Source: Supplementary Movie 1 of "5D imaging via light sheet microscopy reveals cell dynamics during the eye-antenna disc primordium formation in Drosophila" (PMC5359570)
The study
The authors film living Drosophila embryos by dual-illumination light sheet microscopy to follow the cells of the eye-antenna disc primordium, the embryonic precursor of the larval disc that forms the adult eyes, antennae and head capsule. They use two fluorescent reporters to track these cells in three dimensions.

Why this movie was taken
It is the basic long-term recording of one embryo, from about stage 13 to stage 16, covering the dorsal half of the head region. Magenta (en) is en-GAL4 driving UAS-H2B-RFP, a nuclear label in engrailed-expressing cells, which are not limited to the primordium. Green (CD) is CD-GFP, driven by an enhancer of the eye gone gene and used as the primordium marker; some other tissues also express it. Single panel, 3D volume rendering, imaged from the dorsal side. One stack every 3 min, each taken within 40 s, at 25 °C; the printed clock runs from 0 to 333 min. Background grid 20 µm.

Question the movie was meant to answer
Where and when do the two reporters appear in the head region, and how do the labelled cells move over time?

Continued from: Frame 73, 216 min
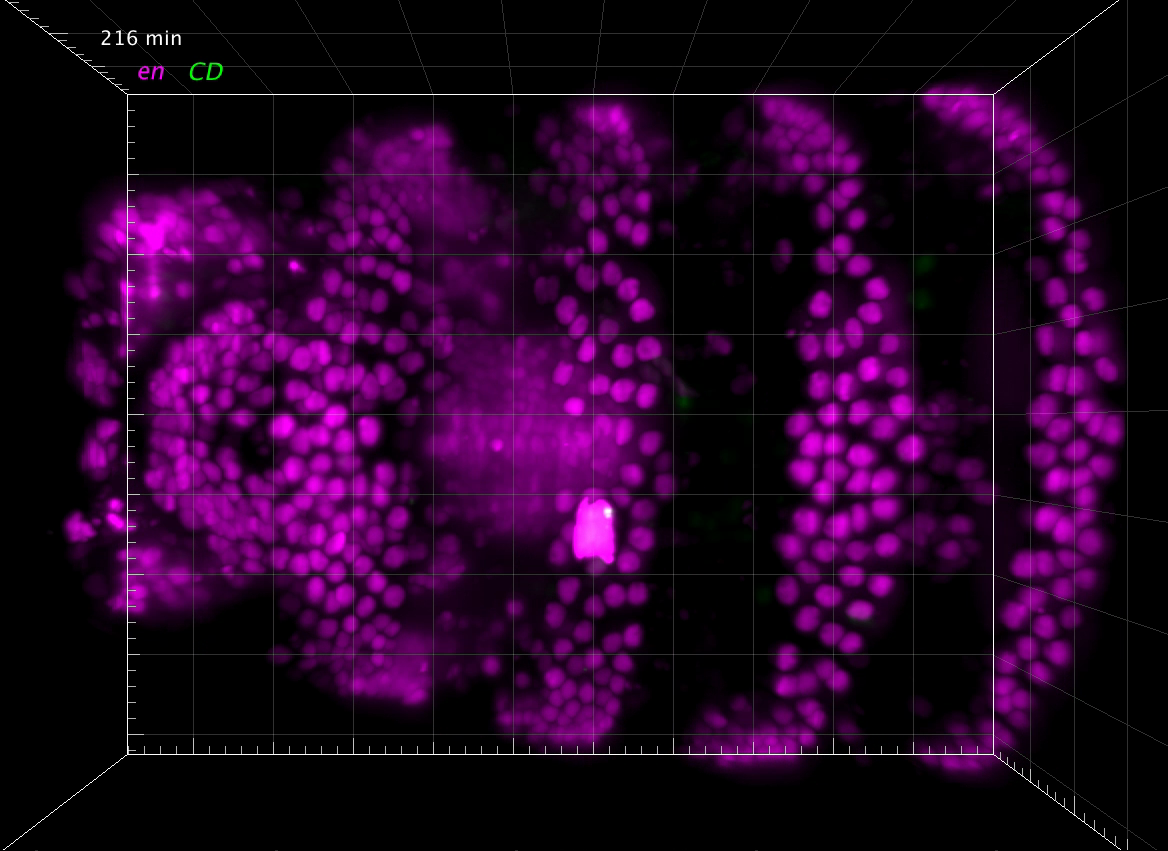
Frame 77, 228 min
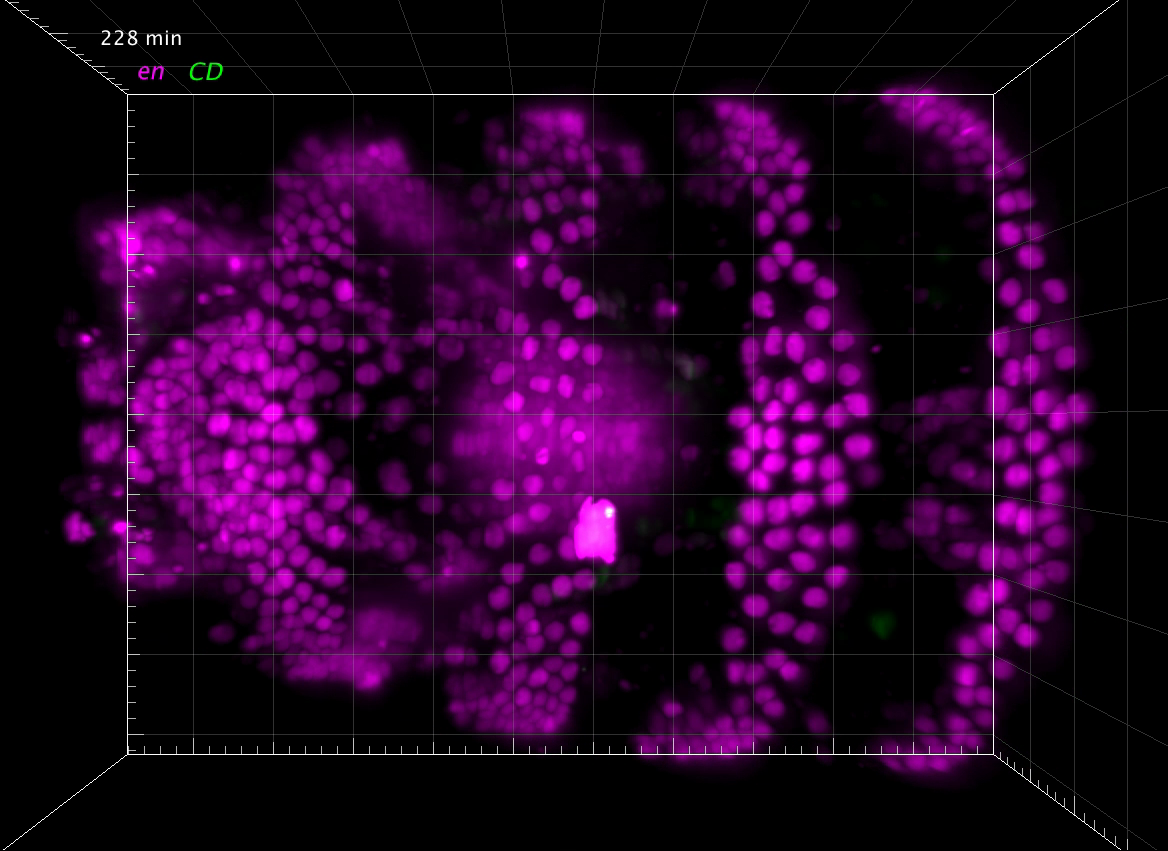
The foremost two en-positive rows fuse into one dense cap as epidermis keeps arriving behind a nearly stalled leading margin. The front gains only about 5 µm, against roughly 15 µm for the second row, so the closed ring collapses: its en-negative centre narrows steadily and is filled by about 225-228 min. The enclosed cells have probably been tucked inward or covered, consistent with the proposed frontal sac entrance, although a view from above cannot show the fold.

The probable clypeolabrum continues its retreat, slipping about 6-8 µm posteriorly while the bright block stays still. The third row advances about 14 µm over it and now crosses its middle. The fourth moves about 13 µm and the fifth about 8 µm, so the pull still weakens toward the trunk. Large dim nuclei emerge behind the second row, probably deeper cells uncovered by its passage.

The primordium now reads as a pair: dim CD-GFP cells line both sides of the probable clypeolabrum and converge behind it. The third row has moved off them, so part of their appearance is probably uncovering, but the authors' tracks also show more primordium cells gaining CD-GFP in this period. A brighter separate CD-GFP spot emerges behind the advancing fourth row on one flank, supporting deep posterior tissue.

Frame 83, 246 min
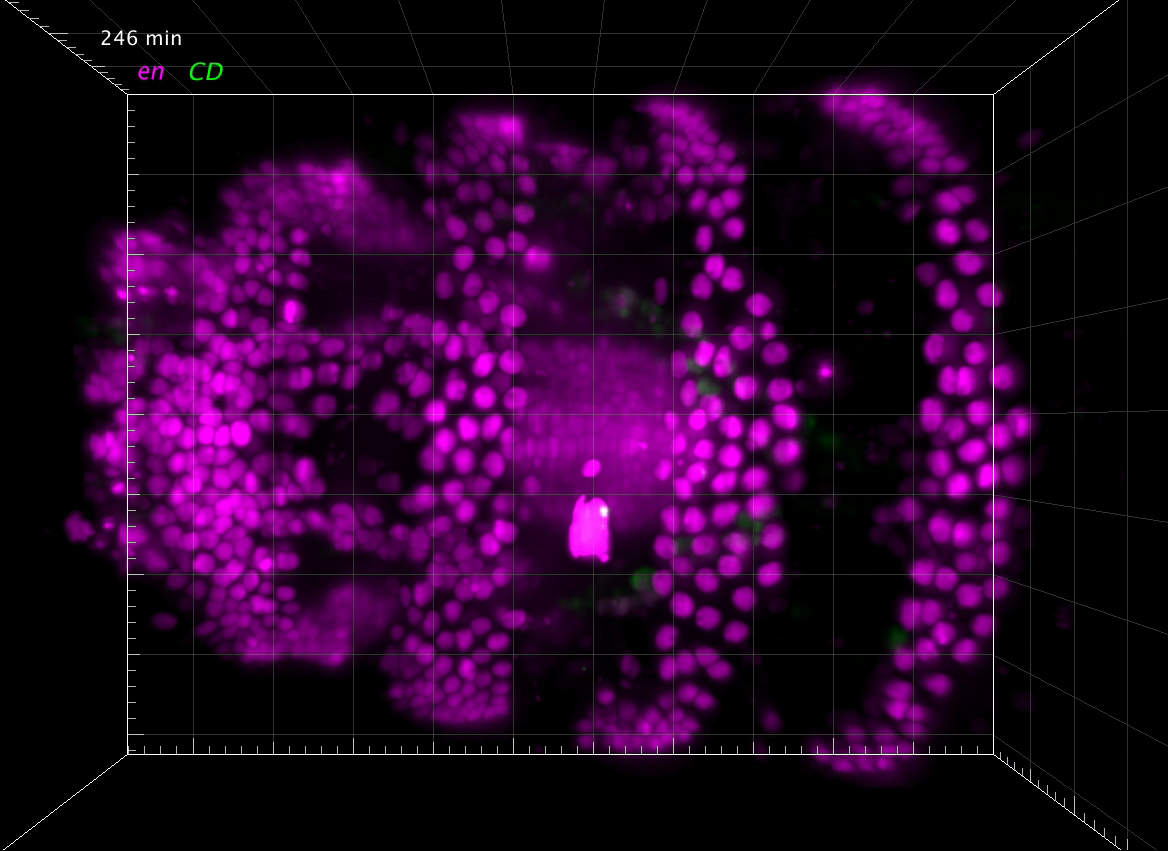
The epidermis now slides forward more like one sheet. Near the midline, the third to fifth en-positive rows advance steadily by about 19, 18 and 16 µm, while their flank portions move about 15 µm, so stretching toward the trunk eases. Ahead of them the fused cap compacts: its rear moves farther than its front, and the head flanks draw slightly inward, consistent with tightening around the head.

The probable clypeolabrum shifts several micrometres posteriorly and is left between the third and fourth rows as the third clears it. Dimmer nuclei between the cap and third row now outline an en-negative centre, perhaps the wall of the dorsal pouch or frontal sac.

The paired primordium becomes easier to see as its CD-GFP arms brighten along both sides of this mass, with some cells slipping up to 10 µm posteriorly, against the epidermis. The arms now reach beneath and just beyond the fourth row, so they lie deeper than it. Some of their cells also carry en signal, including cells clear of the rows, which fits en-expressing primordium cells better than macrophages. The lateral CD-GFP spot farther back stays separate and is probably other tissue.

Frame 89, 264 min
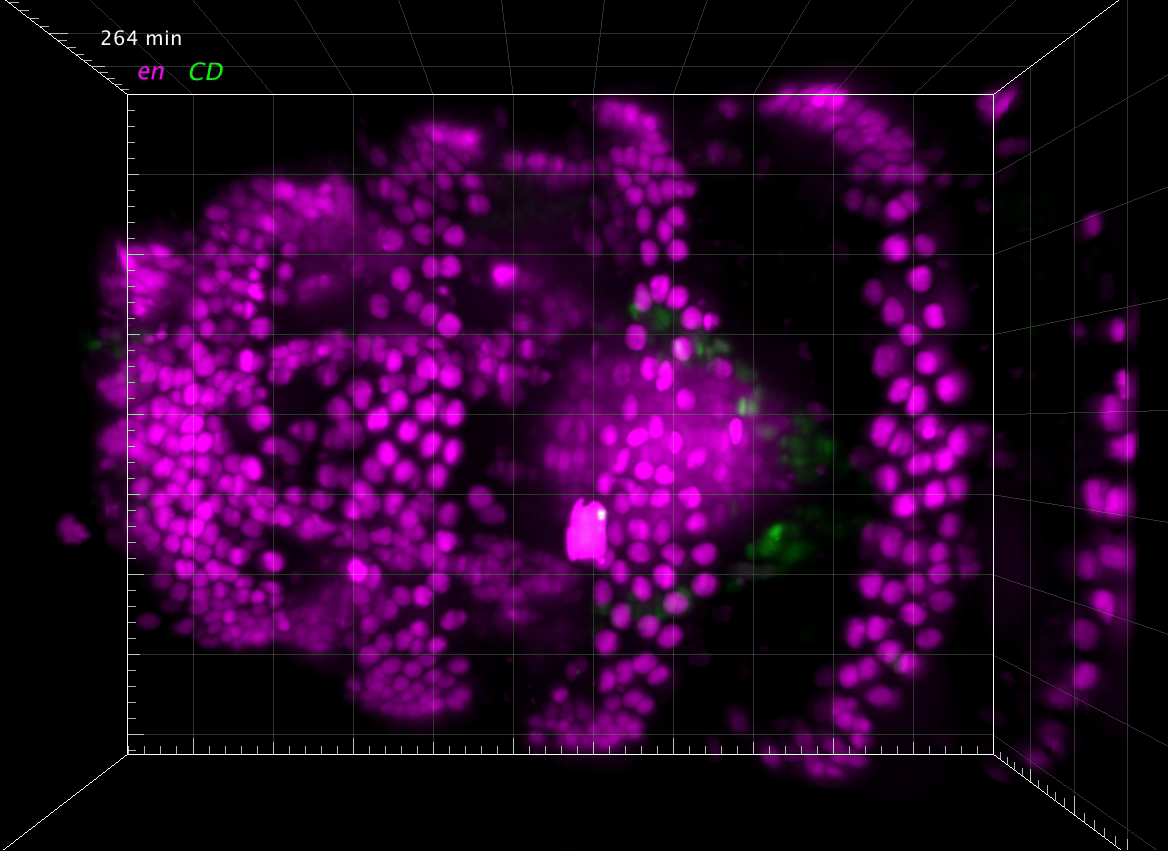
The eye-antenna disc primordium now stands out as a V around the rear of the probable clypeolabrum. CD-GFP shows two clearer patches behind the fourth en-positive row, with fainter streaks running forward along both sides of the mass and converging posteriorly. One patch slips about 7 µm posteriorly and its partner stays nearly still while epidermis advances, placing them deeper. This favours paired, involuted primordium over scattered macrophages, and the cells showing both reporters probably belong to it. Part of the brightening is probably uncovering as the fourth row passes, so how much is new enhancer activity is not settled.

The probable clypeolabrum withdraws faster, its front edge by roughly 9 µm, and its tapered rear becomes visible between the two arms. Epidermis slides over it almost uniformly, the third to fifth rows gaining about 12-16 µm, and a sixth enters. Dim nuclei appear behind the third row, while the en-negative centre ahead of it narrows, consistent with continued infolding near the stalled cap. The head and rows also rock sideways together by a few micrometres between stacks, a slight whole-embryo movement separate from this sliding.

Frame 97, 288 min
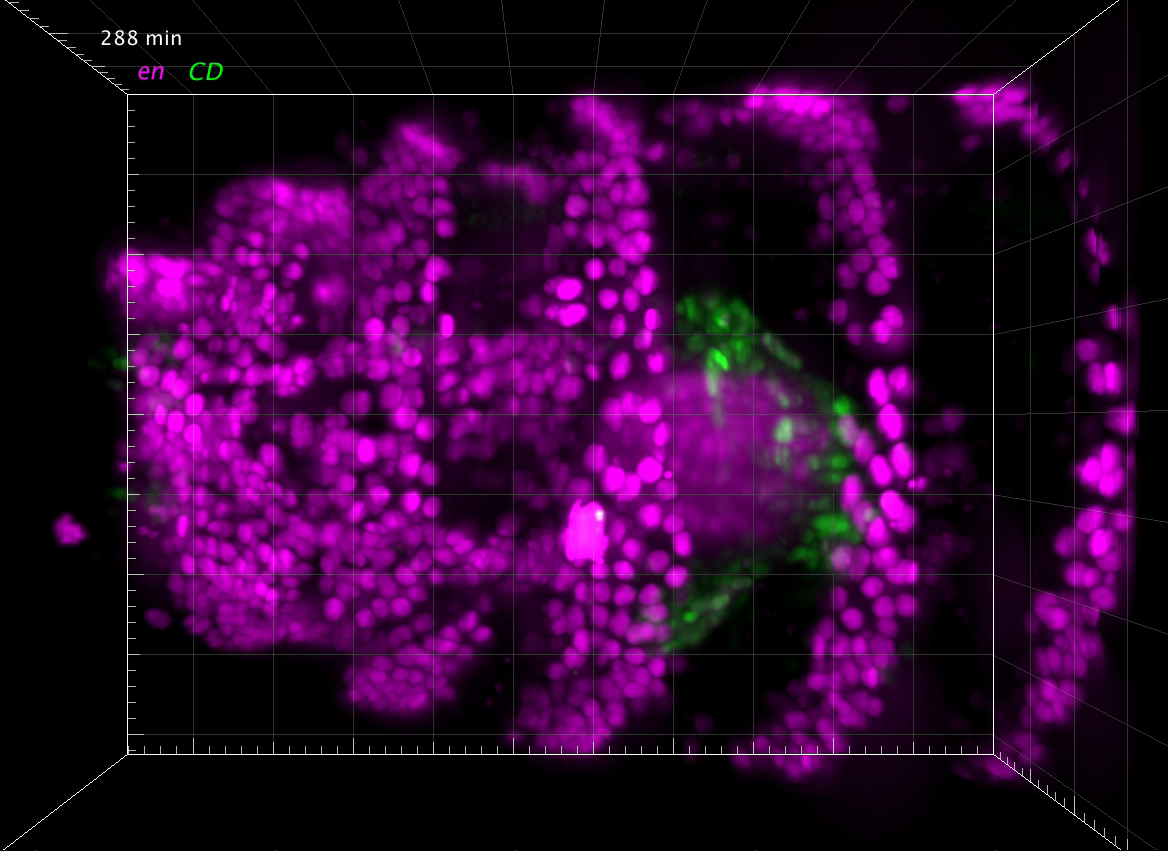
The eye-antenna disc primordium is now carried inward with the retreating foregut region. The two CD-GFP patches strengthen and join faint streaks into arms flanking the probable clypeolabrum, almost continuous by about 279 min. Their posterior ends slip roughly 6 and 12 µm backward until the fifth en-positive row overlaps them, while the clypeolabrum withdraws about 15-20 µm. This coherent, paired movement makes scattered macrophages unlikely. The arms keep brightening after the fourth row has uncovered them, so CD-GFP is probably accumulating in the primordium.

Epidermal advance slows: by 285 min the third and fourth rows gain only about 3-5 µm and the fifth about 7 µm, so internal retreat now dominates involution.

From about 279-282 min the embryo begins to jerk: rows on both flanks shift sideways together by about 6 µm, swing back by some 7-10 µm by 285 min, and shift again by 288 min, when one CD-GFP arm broadens into a cluster. This is too sudden for steady morphogenesis and probably marks early muscle contractions, which in other embryos begin about 14-16 h after laying (PMC11175612). The new cluster may therefore reflect altered viewing depth rather than growth. Small paired CD-GFP clusters also show at the tip of the head.

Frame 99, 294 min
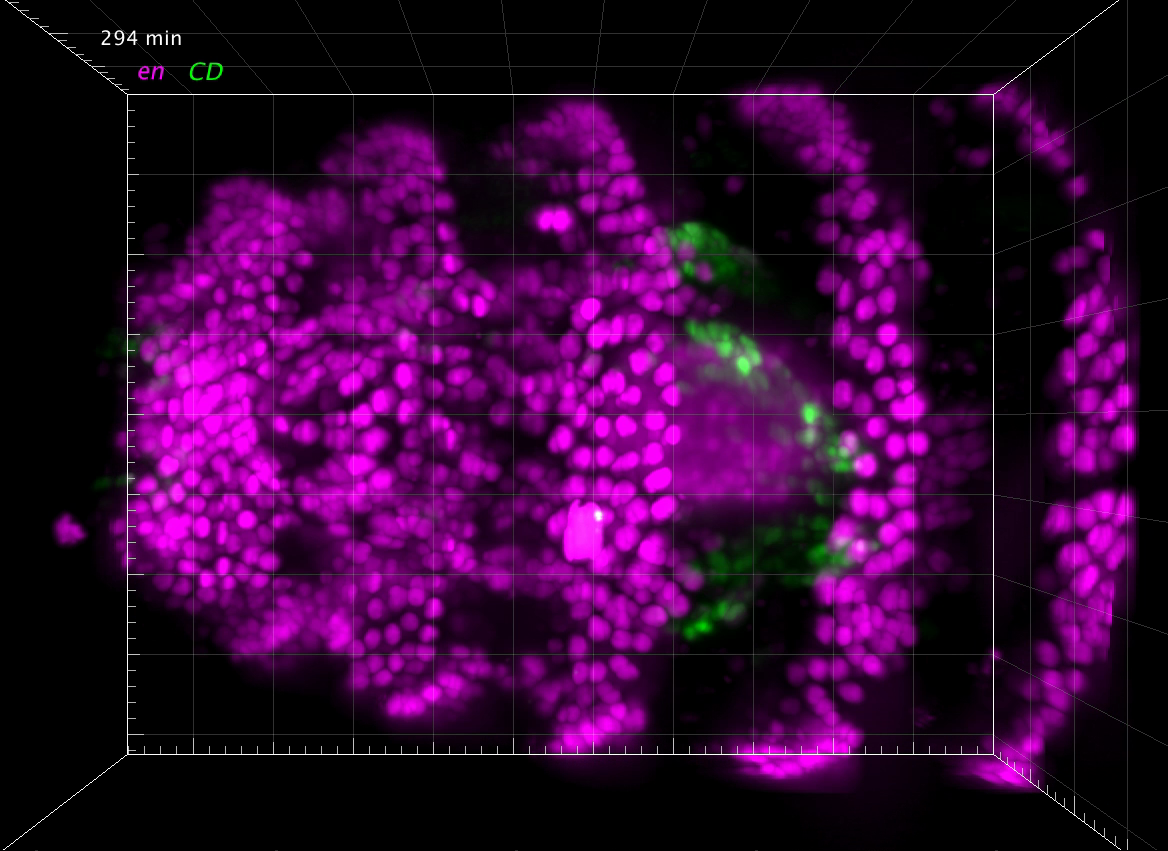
The embryo continues to roll about its long axis inside its envelope, probably because newly active muscles are contracting. The dorsal surface shifts one way by 291 min and then swings back: a bright pair of en-positive bodies moves about 10 µm toward the midline, then about 25-27 µm laterally. The deeper clypeolabrum/foregut region shifts only about 10 µm, as expected nearer the rotation axis. The head and rows end up more evenly displayed across both flanks, and the rows gain little ground anteriorly.

The bright block stays still throughout, so it is probably outside the embryo, on the shell or in the mount. It can reveal drift of the whole preparation but not rolling inside the shell.

The broad CD-GFP cluster now separates into a lateral patch and a strip along the foregut, and the opposite arm also shows two parts. The roll probably separates portions that overlapped in depth, strengthening the case against sudden primordium growth at 288 min. The V-shaped pair persists through the roll, supporting attachment to deep tissue.

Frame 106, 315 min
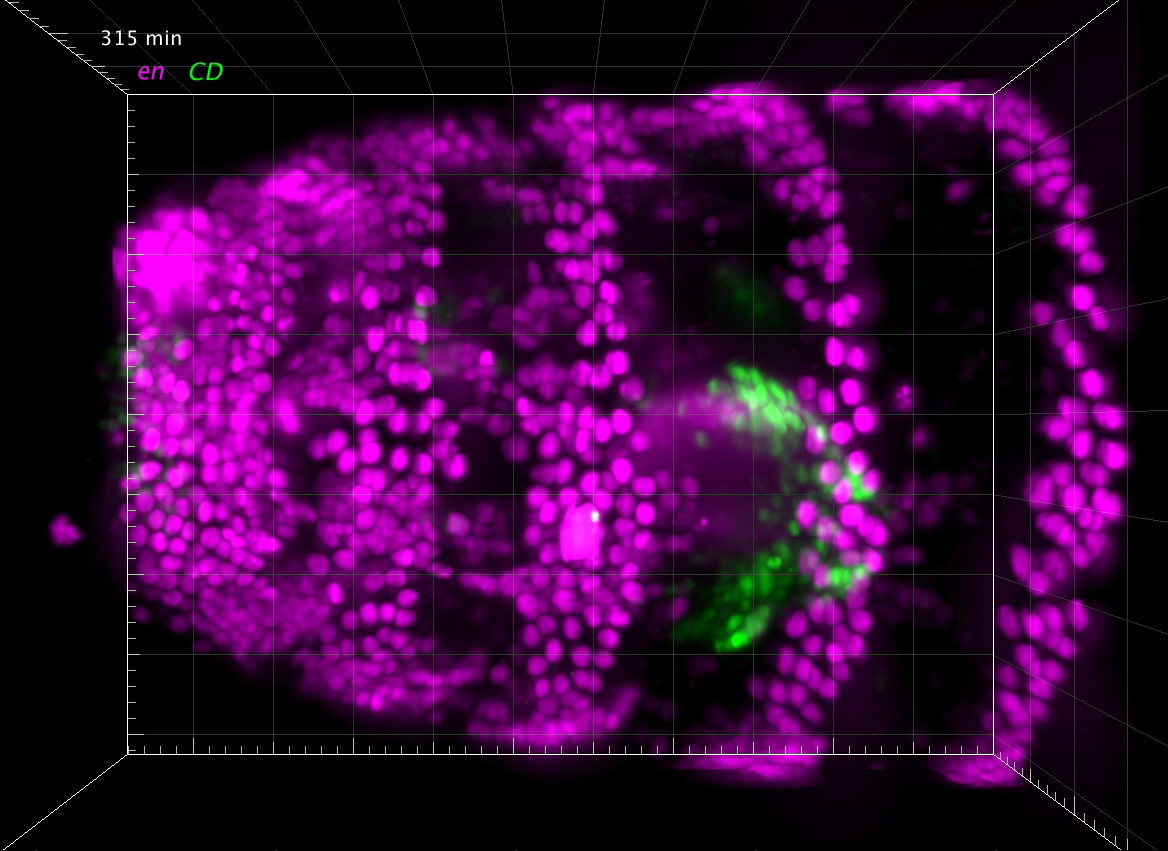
The embryo keeps rolling about its long axis, which fits newly active muscles, while the eye-antenna disc primordium stays paired beside the foregut region. The foregut body swings sideways by tens of micrometres between stacks and both CD-GFP arms swing with it. That coupling supports the primordium being anchored to internal tissue rather than to the epidermis. An intense en-positive mass on one side of the anterior head appears, disappears and returns with these rolls, so it is probably lateral tissue turned into view.

From about 306 min both arms look brighter and resolve into packed individual cells. Because this holds at several roll angles, it probably reflects some CD-GFP accumulation as well as a clearer view. Double-positive cells recur where the arms converge, beside the fifth en-positive row, which favours en expression within the primordium, though overlap in depth is still possible. The lateral patch on one flank dims at the last roll, probably by turning deeper.

Beneath this motion, the fourth and fifth rows still advance roughly 10 µm, so involution is slow but unfinished.

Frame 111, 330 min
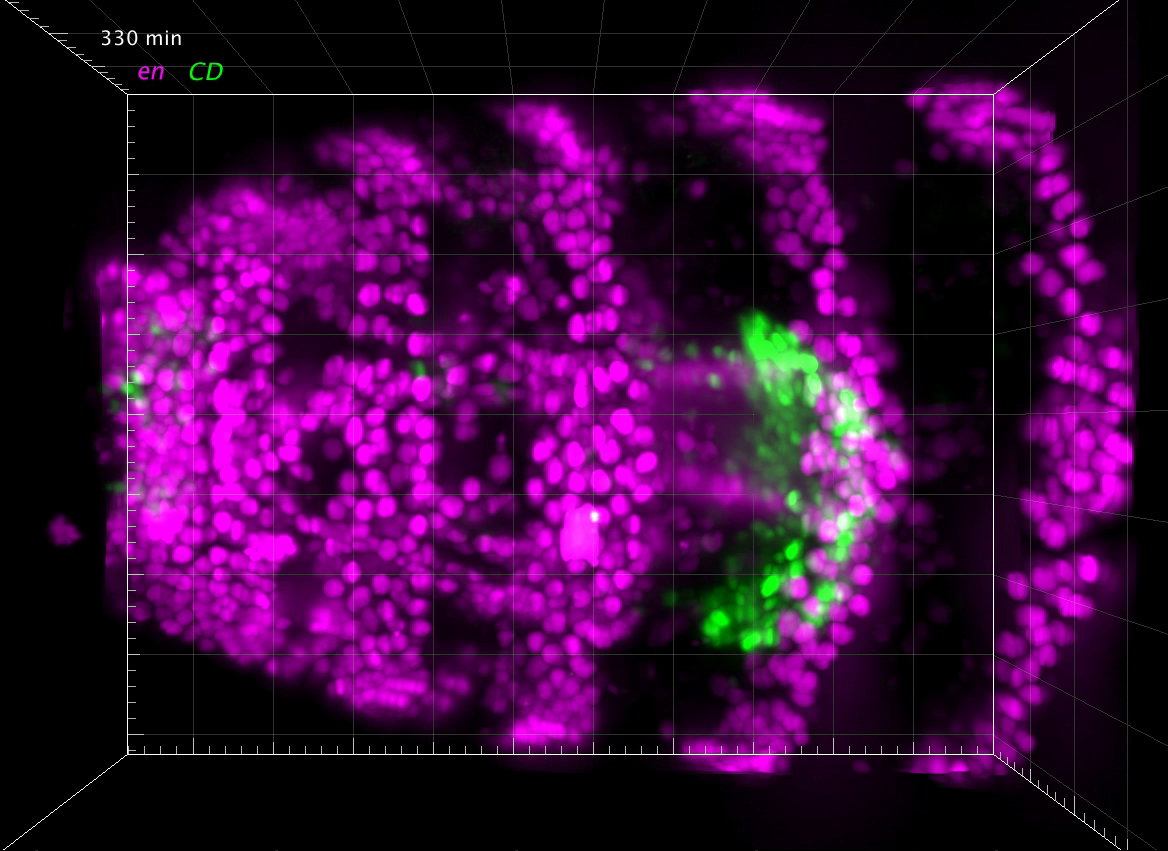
The embryo keeps twitching and rolling, but epidermal advance over the head has essentially stopped: the fourth and fifth en-positive rows end where they began, give or take a few micrometres. Dorsal coverage is probably near its stage-16 endpoint, with muscle activity causing most of the remaining displacement.

The eye-antenna disc primordium stays paired beside the foregut region. Its two CD-GFP arms look nearly symmetric by 318 min, split into three clusters at 324 min and form an almost continuous crescent by 330 min. The extra midline cluster is probably the medial part of one arm, because the same roll pose at 315 min also separated it from the lateral patch. The crescent therefore need not mean that the arms have fused. Packed CD-GFP cells stay bright across several poses, supporting reporter accumulation.

Double-positive cells persist where the arms converge, strengthening the case for co-expression, though overlap in depth remains possible for any single cell here. CD-GFP at the head tip forms two clusters, one on each side of the midline at 318 and 324 min, that spread and change shape with the rolls; they are probably separate, possibly sensory, tissue.

